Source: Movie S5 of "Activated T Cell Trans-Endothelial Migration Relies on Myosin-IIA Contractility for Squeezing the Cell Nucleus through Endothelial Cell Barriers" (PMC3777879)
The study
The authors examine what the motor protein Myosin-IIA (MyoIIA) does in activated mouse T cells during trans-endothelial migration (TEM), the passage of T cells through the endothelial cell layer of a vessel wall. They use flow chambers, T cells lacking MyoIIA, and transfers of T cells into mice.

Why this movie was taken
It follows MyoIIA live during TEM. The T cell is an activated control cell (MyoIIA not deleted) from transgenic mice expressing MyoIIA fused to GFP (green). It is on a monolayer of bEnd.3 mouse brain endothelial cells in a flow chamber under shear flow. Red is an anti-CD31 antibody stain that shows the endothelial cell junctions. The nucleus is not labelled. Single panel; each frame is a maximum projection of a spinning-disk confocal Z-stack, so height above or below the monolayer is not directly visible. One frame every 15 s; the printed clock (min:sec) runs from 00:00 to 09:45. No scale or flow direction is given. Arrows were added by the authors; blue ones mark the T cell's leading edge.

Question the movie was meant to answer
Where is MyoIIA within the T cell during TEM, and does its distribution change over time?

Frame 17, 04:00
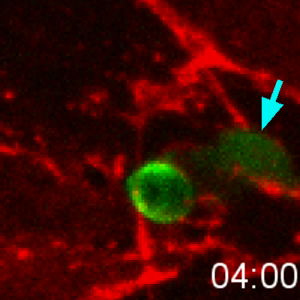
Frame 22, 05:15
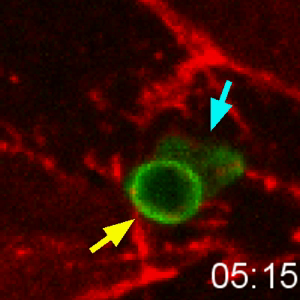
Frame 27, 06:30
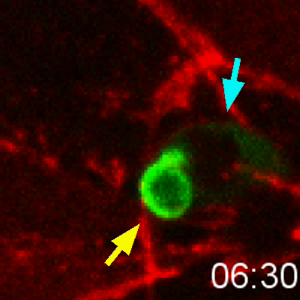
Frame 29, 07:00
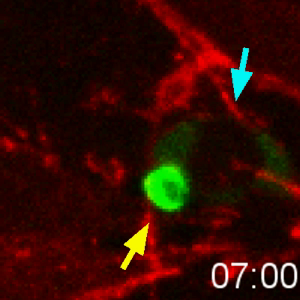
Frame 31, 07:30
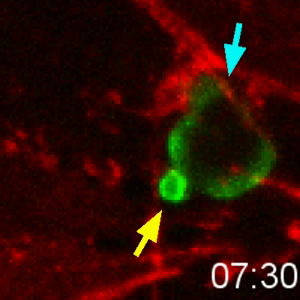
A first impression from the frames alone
The large side lobe has a MyoIIA-poor interior, so it may hold part of the nucleus rather than being an ordinary bleb. Seen: the lobe is diffusely labelled at 05:15, but by 05:45-06:00 its interior is darker than the neighbouring front and is bordered by a MyoIIA rim strongest toward the front. As it collapses (06:15-06:30), the broad dark region opens beside it, while the body's own dark interior has gained signal. A bleb filled with cytoplasm should carry soluble MyoIIA-GFP. Inference: a nuclear lobe may have entered this side pocket and been expelled toward the front by the new rim, a trial of a second route by the nucleus. A very thin or freshly inflated bleb could also look dark.

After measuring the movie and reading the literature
Side lobe turns hollow before nucleus-sized gap opens
In one T cell squeezing through a vessel-wall cell layer, a side lobe lost the myosin from its interior, gained a myosin shell and collapsed while a large nucleus-like gap widened next to it, but without a nuclear stain this could be a piece of nucleus or simply a thin, retracting bleb.

The test that would settle this, a nuclear label or the original Z-stack, is not available, and the evidence is one lobe in one cell.

What is seen is solid. The side lobe fills evenly with MyoIIA-GFP (05:15-05:30), then by 05:45 its interior falls to about 10 while the front is near 49 and background near 1. At 06:00 a myosin rim borders it, about twice as bright toward the front, and the lobe's total signal has risen by about half at constant area. It then collapses as the large dark region, most likely the nucleus on its later position, widens beside it. No frames are repeated or spliced there.

Whether nucleus was inside cannot be told. In favour, the interior is as dark as the later nucleus-like region, the two are joined by a low saddle, and the first lobe at the same site stayed mostly filled. The paper's fixed cell shows that a nucleus in transit leaves a myosin-poor gap.

Several measurements went against it. Holes occurred at three sites in the protrusion, two of them earlier, one beside the first lobe. The lobe's dark area is far too small, and the neighbouring region opens too early, for the lobe to be its main source. An apparent fall of body volume below its earlier minimum disappeared with another threshold, so I withdraw it. Core brightening also happened at 03:45-04:00 with no hollow lobe. Red signal is an unreliable guide to depth. Both lobes at this site followed the order of a bleb cycle, expansion, rim and retraction, which is well described.

I therefore rate a thin or myosin-depleted bleb at about 0.50 and a nuclear tip at about 0.33; the fuller claim that the rim expelled a nuclear tip is 0.25. A second route by the nucleus is not supported.

The paper does not mention the lobe in the passages read, and Fig. 4A jumps from 4:45 to 6:45. The nearest work opened, PMC8121105, already reports nuclear lobes and multiple trial protrusions in T cells crossing brain endothelium, by electron microscopy. What remains new is the time course of one myosin-rimmed pocket. Repeating the movie with Hoechst, which this group used on living cells, would decide it.

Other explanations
1. Tip of the nucleus in the side pocket (about 0.33). For: as dark as the later nucleus-like region (5.6-9 versus 6-7); a low saddle (17, rim about 120) links the two dark areas in frame 25; red over the dark lobe is 17-22, as over the under-layer part, versus 0-4 over the body core; from frame 25 to 26 body radius hardly changes (28.1 to 28.1; 30.7 to 30.5 at threshold 90) while the neighbouring dark area grows.
Against: (a) 3 hole sites, not 1, appear in the protrusion: frame 12 (minimum 12.7, surround 41, beside the first lobe), frames 20-21 (10.8 in a check), frames 23-25. Two of 3 came before the body began its final shrinkage, so a hole is not a nuclear marker. (b) The lobe loses only about 220-440 px of dark area from frame 25 to 26 while its neighbour gains 725-1152 px, and the neighbour had already gained 870-1181 px from 24 to 25, when the lobe lost only about 100-170; the lobe cannot be the main source. (c) My first circle fit put body volume below its earlier minimum at frame 24 (0.51 versus 0.63), but at a fixed threshold of 90 the radius was already smaller at frame 17 (29.3) than at frame 24 (31.0): that support is withdrawn. (d) At 60, radius from 25 to 26 falls 32.3 to 31.4, so constancy is threshold-dependent. (e) The saddle is lit, not dark.
2. Gap or fold where the protrusion curls round a place without T cell (about 0.12). For: the 04:45 hole contains a red spot. Against: it develops smoothly from a lit sheet and stays above background.
3. Vacuole or organelles excluding GFP (about 0.04): no positive evidence.
4. Display, bleaching, splice or focus artefact (about 0.01): tested; focus cannot be tested fully.

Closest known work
Nearest: PMC8121105 (opened, passages). T cells on brain endothelium send several protrusions before nuclear insertion, and nuclei in diapedesis carry nuclear lobes. Same: lobed nucleus and several trial protrusions under flow. Different: electron microscopy of fixed cells; the passages read give no myosin rim and no withdrawal of a nuclear lobe. What is left as new is only the unproven time course of one pocket. It cites Barzilai 2017 on nuclear lobes, not found by search and not read.
PMC7028084 (opened): blebs of primary T cells, expansion 19 s, retraction 32 s; in Arp3-knockdown, not control cells; no endothelium.
PMC7817837 (opened): bleb cycle with cytoplasm inflow and later myosin light chain recruitment; tumour cells.
PMC7308091 (opened): FMNL1 at the T cell rear helps the nucleus through endothelium; no side lobe in the passages read.
PMC12307229 (opened): nucleus as gauge for path choice; not endothelium, no myosin-rimmed pocket.

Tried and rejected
Body-core brightening as proof of nuclear exit: also seen in frames 16-17. Darkness alone as a nuclear marker: holes at two other sites. Body volume below its earlier minimum: depends on the threshold. The lobe as source of the neighbouring dark region: area budget does not fit. Red darkness as a height gauge: suggestive only; a bleb on the body in frames 10-11 had red of 36-45. Fixed-threshold area tracking failed in frames 13-21 and was replaced. Dark area within the convex hull included background; repeated with enclosure on both axes, which can still include some edge pixels (about 110-200 px at the lobe site when no hole is visible).

